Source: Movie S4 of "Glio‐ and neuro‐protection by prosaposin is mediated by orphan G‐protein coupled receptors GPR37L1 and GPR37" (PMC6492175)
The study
The authors use cultured astrocytes from newborn (P2) Wistar rats to test whether two related orphan receptors, GPR37L1 and GPR37, respond to prosaposin (PSAP) and to TX14(A), a short peptide mimicking its neuroactive part. This pairing was disputed.

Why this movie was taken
It is one of five scratch-assay movies under different conditions. A standardised scratch, 700–800 µm wide, was made in an astrocyte monolayer and imaged hourly in an IncuCyte system. Here the medium was depleted of PSAP and supplemented with 100 nM TX14(A), and both receptors were knocked down with adenoviral vectors carrying microRNA cassettes. Single panel: the scratch runs horizontally, with monolayer above and below. The paper does not explain the orange overlay; it is probably the software's mask of cell-covered area, and the grey is the underlying transmitted-light image. The printed clock runs from day 0, 0:00 to day 2, 0:00 (48 h). Scale bar 200 µm; printed field 1.06 x 1.10 mm.

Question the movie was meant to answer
How does the scratched area change over two days when astrocytes lacking both receptors are given TX14(A) without PSAP?

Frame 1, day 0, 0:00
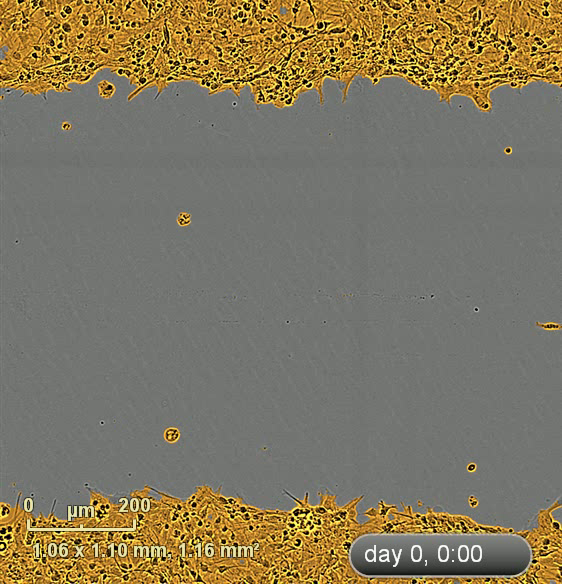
Two sheets of cultured rat astrocytes face each other across a fresh wound and have not yet begun to fill it. In such cultures, losing neighbours on one side normally makes the edge astrocytes polarise toward the free space, extend actin- and microtubule-supported protrusions, grip the substrate and crawl in, pulling followers through cell-cell junctions; proliferation can add cells later. Astrocytes also secrete prosaposin, which could act back on them through GPR37L1 and GPR37. These receptors were reported to signal through Gi-type G proteins, but the responses were small and the pairing was contested (PMC4648071). Here prosaposin is depleted, the TX14(A) peptide is supplied and both receptors are knocked down, so the test is whether the ligand can still influence closure without them. Neither knockdown nor peptide action is visible, and any effect needs the companion movies for comparison.

At time zero the gap is about 785 µm wide and nearly cell-free, matching the intended scratch. The margins are ragged, with short tapered spikes that are probably processes torn or stretched by scratching, though some could be early protrusions. A few rounded, isolated cells lie in the gap, likely dislodged, dying or not yet reattached, plus one elongated cell that appears attached. The many dark, round bodies in the sheets may be rounded cells or debris; their viability cannot be judged here.

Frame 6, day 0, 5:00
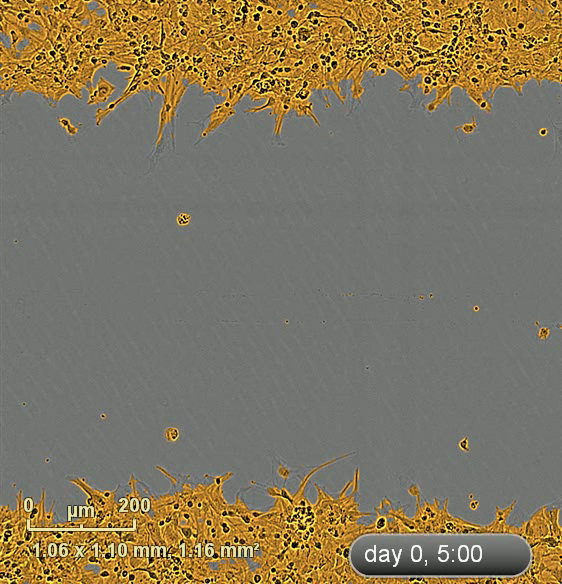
The edge astrocytes have left the static phase and are polarising into the wound, mostly by extending processes while the sheets behind them advance little. Little changes in the first hour. From about 2 h, selected cells on both margins push out tapered arms, the longest reaching roughly 100 µm beyond its starting margin, with a fainter veil ahead of it. The veil is probably a thin, actin-driven lamella, and the overlay largely misses it, so covered area underestimates the real front. The uneven response suggests that a few cells are becoming leaders.

Some of the original spikes persist and lengthen, so they were not all torn remnants. One rounded cell near the upper margin sprouts processes by 3 h, showing it was viable, while two in the open gap stay round. The elongated isolated cell becomes compact at 5 h, for unknown reasons. Small openings within the sheets suggest cells there are thinning or shifting, possibly under tension from the edge.

Early protrusion evidently survives the double knockdown, though residual receptor is possible.

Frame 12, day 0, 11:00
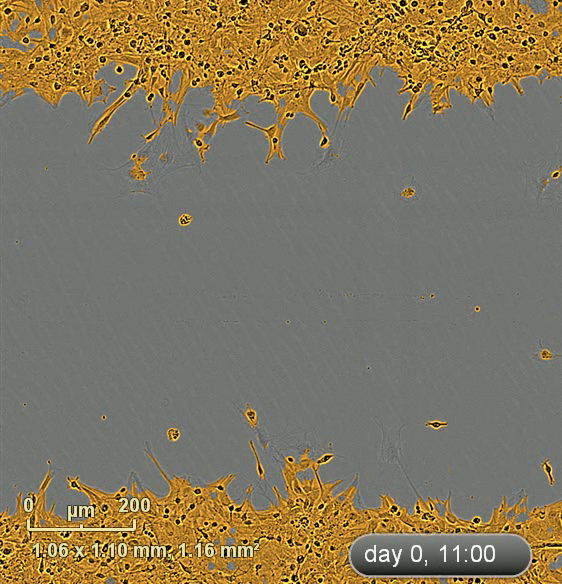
The edge astrocytes have moved from reaching to travelling: some cell bodies now enter the wound as loosely connected individuals while the sheet margins hardly shift. Along the upper margin, the longest arm extends until about 7 h, then thins as cells flatten beyond it into a broad, faint lamella about 190 µm ahead of the sheet, with thin strands still running back. Near the lower margin, another thinly spread astrocyte trails a long tail, suggesting that its front advances faster than its rear adhesions release. Concave edges between neighbouring arms probably reflect contractile tension along strands that remain anchored.

One small isolated cell below the upper margin travels roughly 100 µm between 8 and 10 h, then pauses and spreads. The cell that compacted at 5 h puts out short processes and crawls a little way before settling, so it is alive. A second isolated cell, nearer the lower margin, elongates, rounds at 8 h and elongates again. The two round cells deeper in the gap stay still.

Individual motility thus persists under double knockdown with TX14(A), but coordinated closure is slight. The sheets are still about 760 µm apart, only some 25 µm closer, whereas in the companion culture given control vectors and TX14(A) they close by about 180 µm in the same 11 h. The edge cells here therefore lack collective advance, not the ability to move.

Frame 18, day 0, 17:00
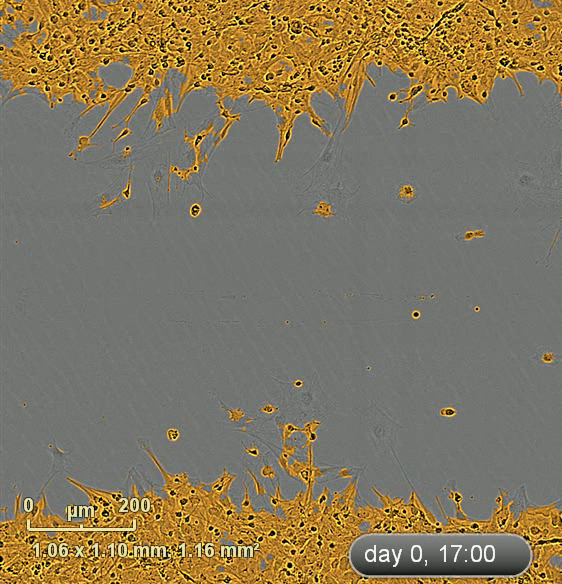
The cells are now invading mainly by escape: they leave the margin singly, while the sheets behind them stay almost where they were, still roughly 755 µm apart. From the upper margin, one cell detaches by about 12 h and advances some 130 µm, fastest at first and slower as it spreads. Another, small and compact, leaves shortly afterwards and covers roughly 200 µm in five hours across open substrate; its speed and size leave open whether it is an astrocyte. Lower-margin scouts, with broad, faint lamellae, now lie about 200 µm ahead of their sheet. Such breakaway suggests that traction at the front exceeds weak cell-cell adhesion, so leaders pull few followers.

Not every reach becomes travel: a central upper arm narrows, lengthens by 15 h, then shortens with little net gain, and one flat cell near the lower margin remains tethered by its long tail.

One round cell that had sat still in the upper half of the gap shifts and becomes smoother at 16 h. It may be reactivating or merely loosening.

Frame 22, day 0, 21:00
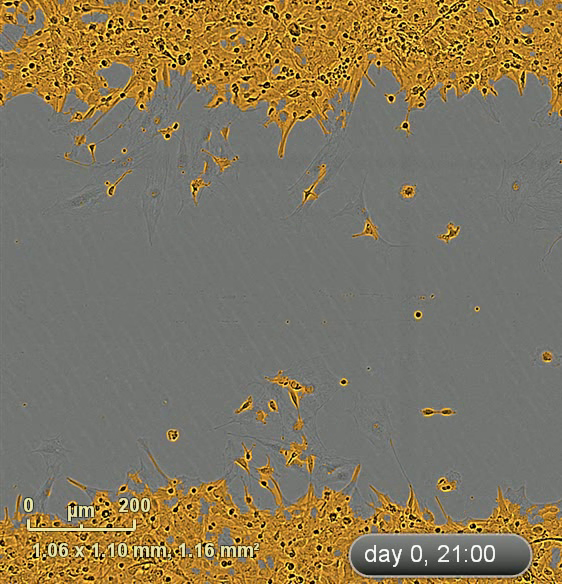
Two populations now seem to share the wound: thin, flat astrocytes that spread slowly and small, compact cells that change shape and move quickly. Near the upper margin, a flat astrocyte extends its lamella only about 45 µm in four hours. A compact cell nearby travels roughly 90 µm by 19 h, largely parallel to the wound, then slows and extends several processes. Its route suggests exploration more than directed closure. Some compact cells could be microglia, which exceeded 15% of cells in conventional primary astrocyte cultures in one study (PMC3419615), or glial progenitors; no marker here settles this.

Cell division also appears to contribute. In the lower half of the gap, an isolated cell becomes compact at 19 h, and by 20 h it is two similar bodies joined by a thin bridge. No other isolated cell lay within about 150 µm an hour earlier, so these are most likely two daughters in late cytokinesis. A round cell below the upper margin sprouts processes by 20 h, so it was viable.

The sheets still barely advance, so the added cells colonise the gap without closing it.

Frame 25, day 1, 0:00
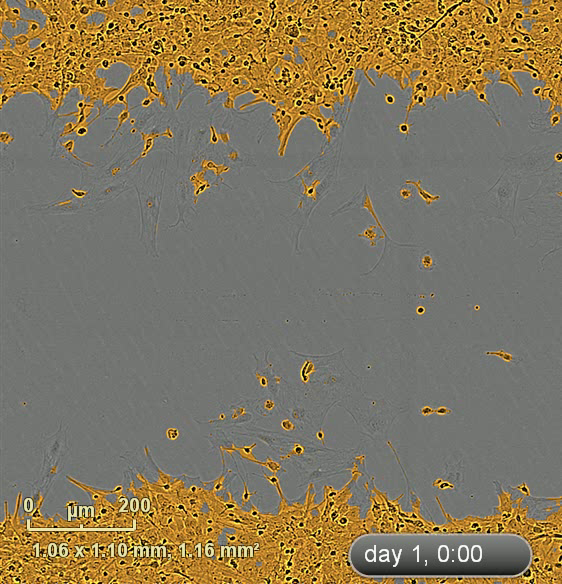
The wound interior is now being populated partly from within, with astrocytes forming thin footholds while compact cells probably divide or disperse among them. In the lower half near the field edge, a spread cell rounds up at 22 h and gives way to two elongated cells by 23 h, consistent with mitosis and quick daughter separation, though a cell arriving from outside the field cannot be excluded. One then lies about 90 µm from the starting point at 24 h. Below the upper margin, one spread cell likewise becomes two neighbours at 23 h, through division or separation of overlapping cells; one stays put and the other moves off.

The pair linked since 20 h is still joined and barely spread after four hours. Its position on otherwise empty substrate still favours sisters, so their connecting bridge is probably a midbody that has not been cut.

Near both margins, flat astrocytes hold broad lamellae with concave, probably contractile edges, and one upper cell extends a curved process farther into the gap. The sheets stay almost stationary, so new cells add colonists rather than collective advance.

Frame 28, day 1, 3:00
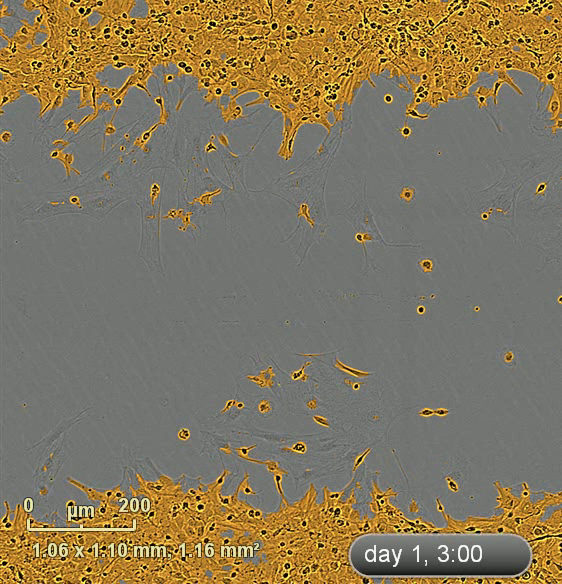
The compact cells now seem to use the flat astrocytes as a substrate, so the two populations overlap instead of building one advancing front. Below the upper margin, a flat astrocyte pushes its lamella steadily, about 30–40 µm in three hours, consistent with slow spreading on new adhesions. A compact cell pulls in its processes and then moves about 70 µm along or over this astrocyte in the last hour, probably with weaker, faster-cycling adhesions. Another apparently travels about 115 µm mostly parallel to the wound by 26 h, then pauses beside a flat cell. Such speed keeps microglia or progenitors plausible.

The tapered upper cell flattens and drops out of the overlay, so spreading can lower the measured coverage. Near the lower margin, an isolated flat astrocyte extends a thin process roughly 60 µm.

The linked pair remains unchanged seven hours on; if these are sisters, as their isolated origin suggests, final abscission is slow on this bare substrate. The sheets still hardly move, so individual motility persists without collective closure.

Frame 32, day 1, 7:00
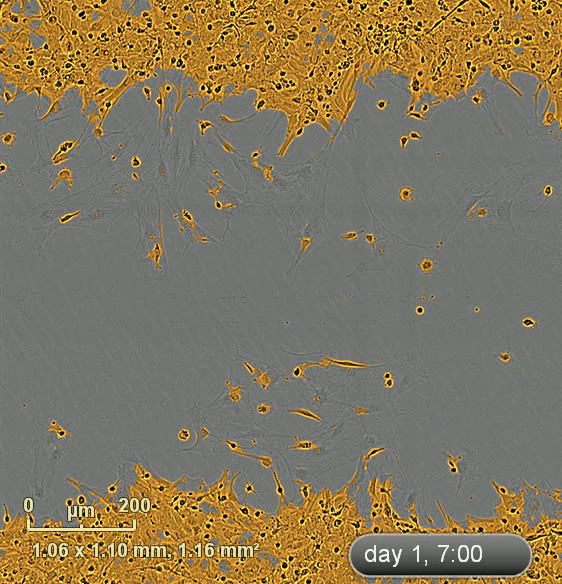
The compact cells are using the flat astrocytes as tracks into the wound, strengthening the substrate reading, and an isolated cell divides beside the upper margin. One compact cell travels roughly 115 µm along the elongated astrocyte below the upper margin, almost all of it by 29 h, then stalls just short of a lamella tip that itself hardly moves. Another runs along the isolated flat astrocyte near the lower margin, covering about 85 µm between 28 and 29 h before stopping near its far end. Contact guidance, or better adhesion on astrocyte surface and matrix than on bare substrate, could explain both stops. Bare substrate is not a strict barrier, since a cell enters the open gap from outside the field by 31 h.

The division is the clearest so far. A small process-bearing cell, long tethered to the upper margin by a thin strand, rounds up at 28 h, loses the strand and becomes a doublet by 29 h, and two equal daughters put out their own processes by 31 h. The older linked pair stretches at 28 h and separates by 29 h, about nine hours after it appeared, consistent with late abscission between motile sisters. One astrocyte lengthens its sideways process by about 40 µm, but the sheets barely advance.

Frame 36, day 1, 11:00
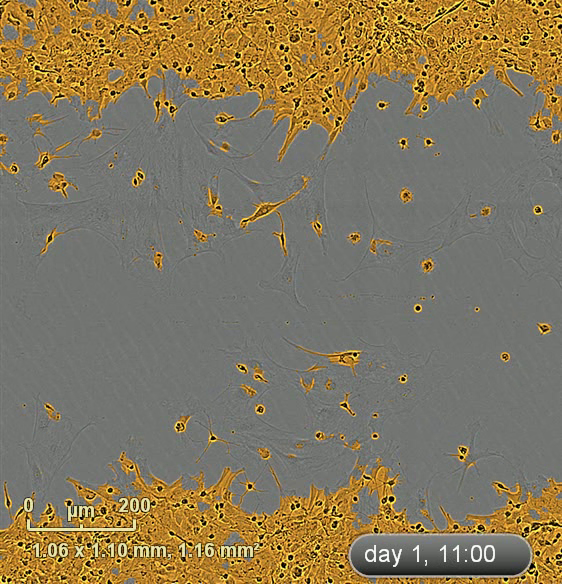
Flat astrocytes are now spanning the wound as a thin, open network, ahead of sheets that still barely move. The central upper one pushes its tip about 60 µm deeper, while a tapered process reaches up from the lower colony. At their closest, the opposing outposts are now roughly 65 µm apart, down from about 140 µm. The overlay misses most of this because the lamellae are so thin. A flat astrocyte's sideways process appears to meet its neighbour, and smooth concave edges between anchor points suggest actomyosin tension.

Near the upper margin, a tapered arm shortens or thins within the first hour, leaving its tip cell detached but almost stationary, so losing contact does not guarantee migration. Near the lower margin, a compact form gives way to a star of long, thin processes, perhaps astrocyte stellation or a second cell on top.

A third behaviour appears beside the lower colony: a spindle cell shortens its long arms and by 35 h is a small body with several fine radiating processes, like another that already sits still next to the sheet. These could be stellate astrocytes or oligodendrocyte-lineage cells. A round cell nearby, motionless since the scratch, gains a curved process from 33 h and starts to shift, so it is waking or being pulled by a neighbour. Among the compact cells, one spindle about 150 µm long appears in the last hour, too abruptly to identify its origin.

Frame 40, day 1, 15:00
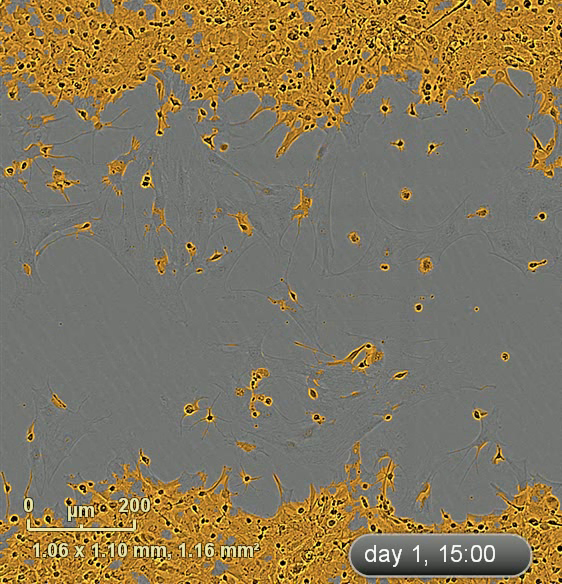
The astrocyte outposts now seem to bridge the wound at one point: a thin process from the central upper outpost reaches the lower colony, where about 65 µm separated them four hours ago, though true contact cannot be resolved. This is a strand between scouts, not sheets meeting.

A compact cell moves down from the upper network roughly 90 µm by 37 h, then slows and settles at the outpost, again consistent with using flat cells as substrate. The long spindle seen at 35 h is gone an hour later, so it was a brief extension, too quick for stable astrocyte spreading and more like a motile microglial or progenitor cell. Near the lower margin, the star resolves into compact cells beside a thin process-bearing one, favouring overlapping cells over stellation.

At the upper sheet's far edge, a linked clump extends about 80 µm inward, a local exception to single-cell escape. Elsewhere one central arm shortens or flattens, several round cells stay fixed, and the margins barely advance.

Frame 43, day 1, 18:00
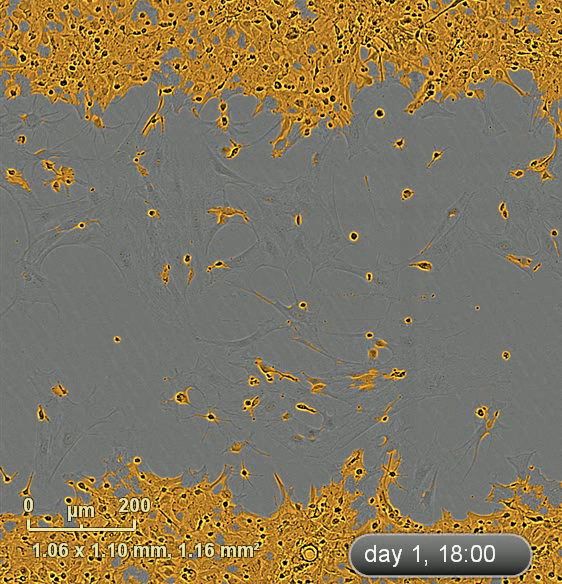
The astrocytes are reinforcing the bridge across the wound while releasing footholds elsewhere, so the network remodels more than it fills. The central strand has held for three hours. Beside it, a flat astrocyte at the top of the lower colony draws out into a spindle about 175 µm long, whose inner tip now seems to reach the upper outpost, consistent with adhesion and tension along the bridge. To the right, a flat astrocyte thins and loses most of a long curved arm by 42 h and narrows into a diagonal spindle, so such concave, tensed spans are reversible.

Compact cells reorganise faster. In the lower colony, a cluster gives way within one hour to a string about 225 µm long, probably several cells end to end, which then shortens and breaks up. Near the upper margin, a process-bearing cell is replaced by a smooth round one, perhaps entering mitosis, detaching or dying.

The sheet margins remain almost stationary.

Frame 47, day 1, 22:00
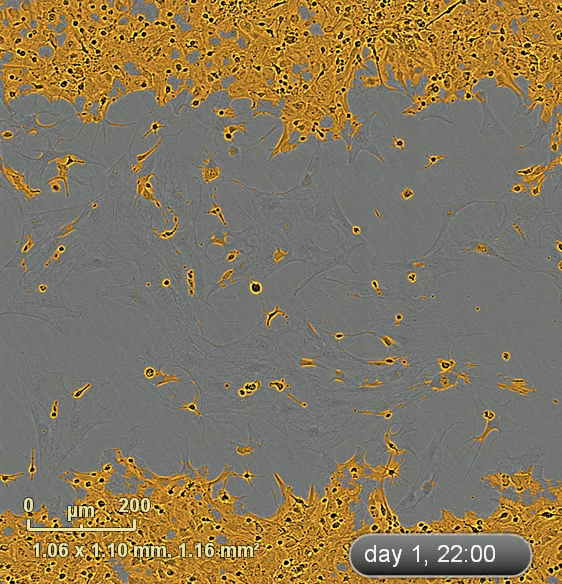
The flat astrocytes are widening their bridge into a connected network, while cells within it still round up and let go. Left of the central strand, spreading lamellae fill much of a former concave gap, and the upper network now seems to reach the lower colony along a broader path. To the right, the diagonal spindle regains a curved sideways arm, so tension-bearing links can re-form after retracting.

Along the old bridge, a thick spindle about 115 µm long stands out at 45 h, with a shorter piece lying in line beyond its lower end. An hour later its upper end holds a large round cell, with a smaller branched body just below. This could be mitotic rounding, contraction before detachment, or a compact cell lying over the flat astrocyte; no daughters are visible yet.

Near the base of the diagonal spindle, a round cell has separated into no daughters: it appears at 43 h where a process-bearing cell had stood, and it still holds three dark bodies at 46 h, perhaps a stalled division or a dying cell. Near the upper margin, the smooth round cell gives way to an elongated one by 44 h, making death less likely. Compact cells keep reshuffling over the network, and the sheet margins barely advance.

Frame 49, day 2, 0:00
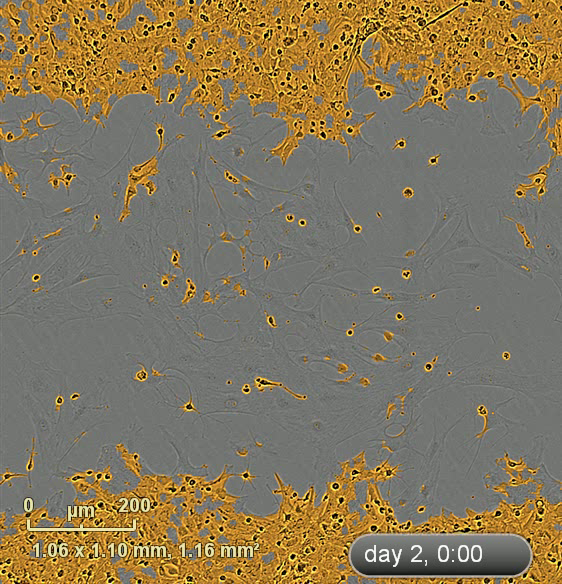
The flat astrocytes end the two days as an open network across much of the wound, while the sheets remain about 755 µm apart, only some 30 µm closer than at the start. The bridge persists, but local turnover continues: the diagonal spindle appears to lose its curved arm again, and flat processes near the upper network frame a round opening about 65 µm wide, consistent with tension between anchors.

The large round cell on the bridge is gone by 47 h without clear daughters there, while its branched neighbour becomes compact. Two small round cells seen higher up at 48 h could be daughters, but the link is weak, so mitosis of that cell remains unproven. Nearby, an arc-shaped cell gives way to a compact cell and scattered fragments, perhaps retraction remnants.

Spreading and motility therefore survive double knockdown with TX14(A), with little collective closure. The overlay marks only about 12% of the original gap because it misses thin cells. By this time the control-vector culture given the same peptide has almost closed and is about 86% covered, while the prosaposin-depleted culture without peptide still has a gap of about 710 µm. This wound thus behaves as if TX14(A) had not been added, the result expected if the peptide needs these receptors, though each condition is a single field.

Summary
Scratching removed the neighbours of cultured astrocytes on one side and opened bare substrate. The edge cells responded by polarising, spreading and crawling inward, mostly as individuals. At 0 h the gap was about 785 µm wide and nearly cell-free. Selected edge cells extended arms from about 2 h, and by 11–17 h some had broken away or lay far ahead as thin lamellae, leaving the sheets almost in place. This suggests that traction exceeded cell-cell cohesion, although neither was measured. Small, compact, fast cells were already crossing the gap by 8–17 h and later moved among the flat ones, often along them. Division added some cells: a tethered cell rounded at 28 h and was two daughters by 31 h, an isolated cell very probably divided at 19–20 h, and other candidates were ambiguous. Opposing outposts apparently linked by 39 h (day 1, 15:00), and by 48 h flat astrocytes formed an open network across much of the wound. Its concave, probably tensed edges formed, retracted and re-formed. Prosaposin signalling through GPR37L1 and GPR37 could normally promote the collective part of this behaviour, but no signalling was visible.

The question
The scratched area is populated but not closed over two days: the sheet margins go only from about 785 to 755 µm apart, while scattered cells progressively occupy the space between them. The 0 h and 17 h frames show the slow start, 27 h and 39 h the growing outposts and bridge, and 48 h the incomplete network. Cell bodies and thin processes reach over roughly 60–70% of the original gap at 48 h by image texture, but the overlay marks only about 12% because it misses thin astrocytes. The companion movies give this meaning. With the same medium, TX14(A) and control vectors, overlay coverage reached about 86% and the gap had almost closed; TX14(A) without vectors, and full medium, reached about 90%. With prosaposin depleted and no peptide, the sheets stayed about 710 µm apart and coverage reached only 24%. The knockdown culture therefore resembles the ligand-free one, so TX14(A) appears to lose most of its effect without the receptors, and exposure to viral vectors alone does not explain the failure. Limits remain: one field per condition, possible residual receptor, both receptors removed together, and no knockdown culture without TX14(A).

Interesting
Compact cells run along flat astrocytes in bursts, with some near 70–115 µm in an hour. They could be microglia, which exceeded 15% of conventional primary astrocyte cultures in one study (PMC3419615), glial progenitors, or a motile astrocyte state. I am fairly confident of the two behaviours but not of identity. Similar compact cells roam the other wounds, so they are not caused by the knockdown. Staining for Iba1, NG2 or Olig2 and GFAP after tracking, or repeating after microglial depletion, would test this.

Leaders escape without pulling the sheets along. The prosaposin-depleted culture with unmanipulated receptors does much the same, whereas the control-vector and full-medium sheets advance as broad fronts. Escape by single cells thus looks like the default when signalling is missing, and the receptors may serve mainly to bring followers along. Weak junctions or firmly anchored sheets could each explain it. The pattern is clear and the mechanism speculative. Traction-force imaging, N-cadherin perturbation and re-expression of each receptor would test it.

Openings multiply in the upper sheet, from almost none to about 5% of its area by 48 h, against 2% or less in the corresponding sheets of the other four cultures. Astrocytes there may be thinning, retracting or dying, perhaps because losing receptor signalling removes protection; the overlay may also simply miss flattened cells. I am confident the unmasked patches increase, but unsure they are bare. Membrane and nuclear labels, a death dye and an unscratched knockdown culture would distinguish these.

